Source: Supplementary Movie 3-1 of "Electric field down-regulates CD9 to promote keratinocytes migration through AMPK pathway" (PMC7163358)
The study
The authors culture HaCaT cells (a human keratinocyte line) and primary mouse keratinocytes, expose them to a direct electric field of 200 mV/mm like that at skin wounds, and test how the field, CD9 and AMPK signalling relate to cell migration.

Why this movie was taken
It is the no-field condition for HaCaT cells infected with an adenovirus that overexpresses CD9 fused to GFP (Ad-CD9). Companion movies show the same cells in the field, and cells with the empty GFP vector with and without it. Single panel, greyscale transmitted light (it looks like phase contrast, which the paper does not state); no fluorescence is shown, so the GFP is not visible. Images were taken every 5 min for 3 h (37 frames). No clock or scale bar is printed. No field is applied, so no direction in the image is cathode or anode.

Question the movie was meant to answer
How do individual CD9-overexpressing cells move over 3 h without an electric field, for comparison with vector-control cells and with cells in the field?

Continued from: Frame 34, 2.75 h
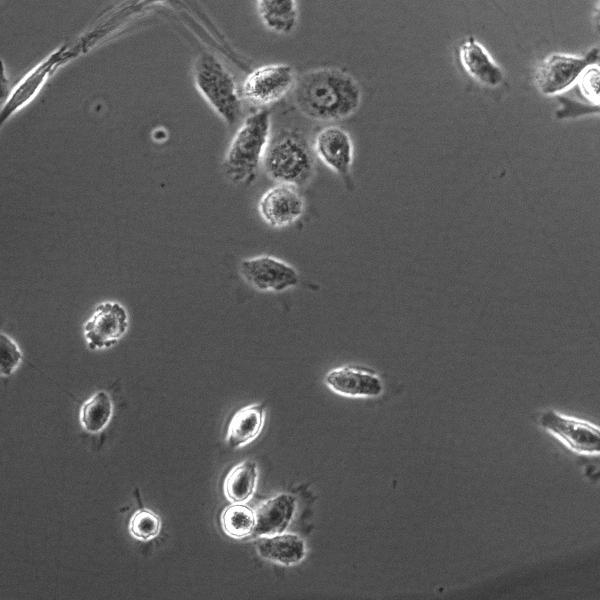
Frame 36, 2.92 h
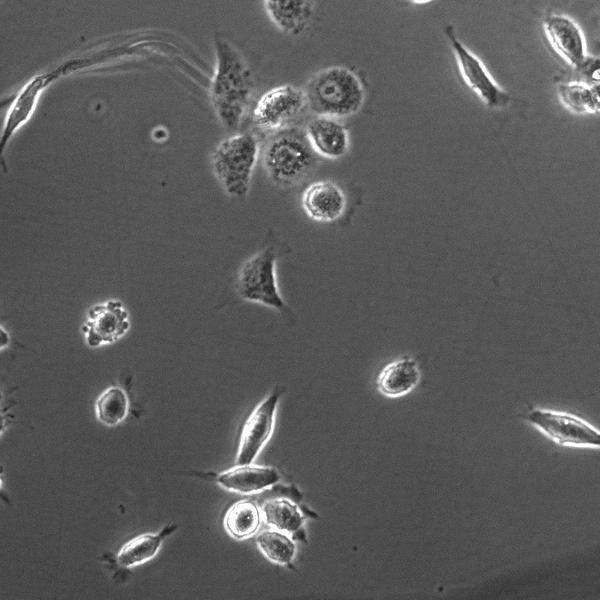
The probable daughter finally re-spreads, supporting temporary loss of grip rather than another mitosis: it anchors tufts of spikes at two opposite ends, then stretches between them into a spindle within ten minutes. With both ends gripping, it has no clear front yet.

Of the parted pair, the cell nearer the cluster elongates at both ends while its body hardly moves, until its inner tip touches the topmost cluster cell, which has turned sideways and grown a long, thin process. That tip lies opposite the pair's earlier contact, so a rear marked by contact remains possible. The outward cell keeps moving away while it compacts. In the cluster, one cell stays bright and round without a furrow, so weak adhesion and early mitosis both remain possible.

The loose group both tightens and sheds: a teardrop cell retracts its tail and wedges in, while a round cell leaves with ruffles on its free side. The departed tapered cell drops its sideways process and becomes triangular. The collapsed spindle stretches out again. Headings remain unshared.

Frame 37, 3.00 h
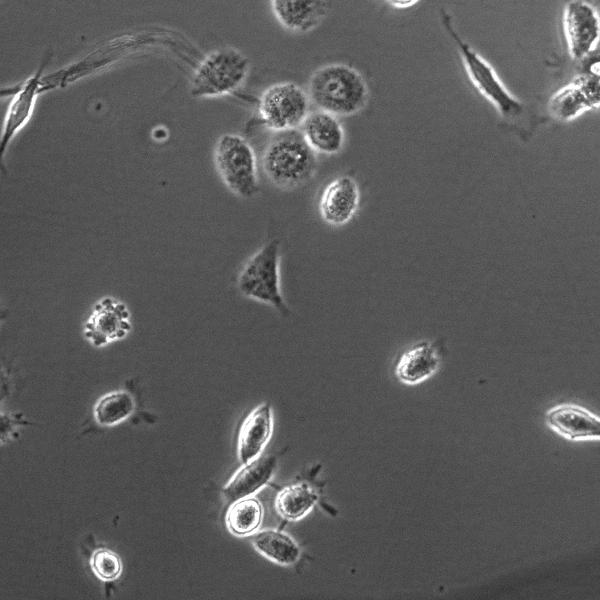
The keratinocytes end as they began, contracting, re-spreading and choosing fronts individually. The probable daughter loses its spindle shape within five minutes: it abandons one spiky end and collapses into a bright sphere near the other, so its grip was not yet stable, probably because new adhesions could not withstand myosin tension.

The outward cell of the parted pair keeps its heading behind a small ruffling front, again without a field. The inner one shortens yet stays touching the topmost cluster cell, which drops its long process and turns, so contact has not repelled them yet. The bright round cluster cell still shows no furrow.

In the loose group, the angular cell rounds and shifts toward the strands. Thin lines now join it to its neighbour; they may be its own tail or the strands continuing beneath it. The strands also cross the far spindle and continue beyond it, favouring attached fibres over its own tail.

Motility here is vigorous but undirected; whether CD9 alters it requires the vector control and tracked paths.

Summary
HaCaT keratinocytes crawl by repeatedly extending a front, gripping the substrate and contracting the rear. Here that cycle was fast and self-directed: cells spread, rounded and reassigned fronts, often within 5 min. Encounters gave cells temporary cues. Cells sometimes withdrew or protruded on their free sides (0.50–1.17 h), but also slid past or stayed against neighbours, so contacts loosened and re-formed without becoming a stable sheet. A flexible strand linked the central pair until 1.50 h, then joined the former left cell to other cluster cells until about 2.67 h.

The oval cell held one heading until about 1.4 h and stalled at 1.50 h. It later met another cell and pivoted against it; afterwards one of the two travelled outward and the other touched the cluster, but which is the oval cell is uncertain. Of two very flat cells in the loose group, one barely moved and the other crept about its own width in 3 h; a blebbing cell stayed in place throughout. One sphere, round by 1.58 h, showed probable anaphase at 2.08 h and divided by 2.17 h; its daughters separated, and one probable daughter spread and rounded again by 3.00 h.

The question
Partly answered. Without a field, these cells move vigorously, and speed and persistence differ widely. Rough automated tracking gives steps almost no shared direction (alignment about 0.02–0.12, where 1 is perfect), whereas most settings gave 0.3–0.4 for uninfected HaCaT cells in the field. The oval cell covers roughly three times as far by 1.33 h as the creeping flat cell does in 3 h.

The movie cannot show whether CD9 changes speed, adhesion or persistence: GFP is invisible and no vector cells are in this field. The companion vector movie is denser and has different contrast, so a comparison by eye would not isolate CD9. In earlier work, CD9 overexpression slowed HaCaT scratch closure [PMC3797697], so vigorous movement here does not exclude slowing. There is no scale bar; contacts, pivoting pairs and one division complicate tracking.

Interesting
First, a dark strand links successive cells and outlasts many shape changes. It measures about 95–100 px kinked at the start, about the same pulled straight at 1.33 h, and about 90 px at 1.75 h. Near-constant length and width argue against a tether being drawn out and favour a flexible fibre, perhaps inert, that cells grip and release; a stiff cell remnant remains possible. Membrane, actin, tubulin and midbody labels would separate these, and the GFP channel would show whether it carries CD9.

Second, spread area alone does not predict travel. The flat cells moved little, yet the compact, bright round cell ended almost where it began, while both central cells finished far away. Adhesion strength, neighbours or CD9 dose may differ; the cause is a guess. Tracking speed against spread area, paxillin adhesions and GFP intensity would test this.

Third, a probable daughter spreads, then collapses back to a sphere (2.92–3.00 h). Adhesion may mature slowly after division; I have moderate confidence in its identity and low confidence in the cause. Follow many daughters with adhesion and myosin reporters, in vector and CD9 cells, with mild myosin inhibition.

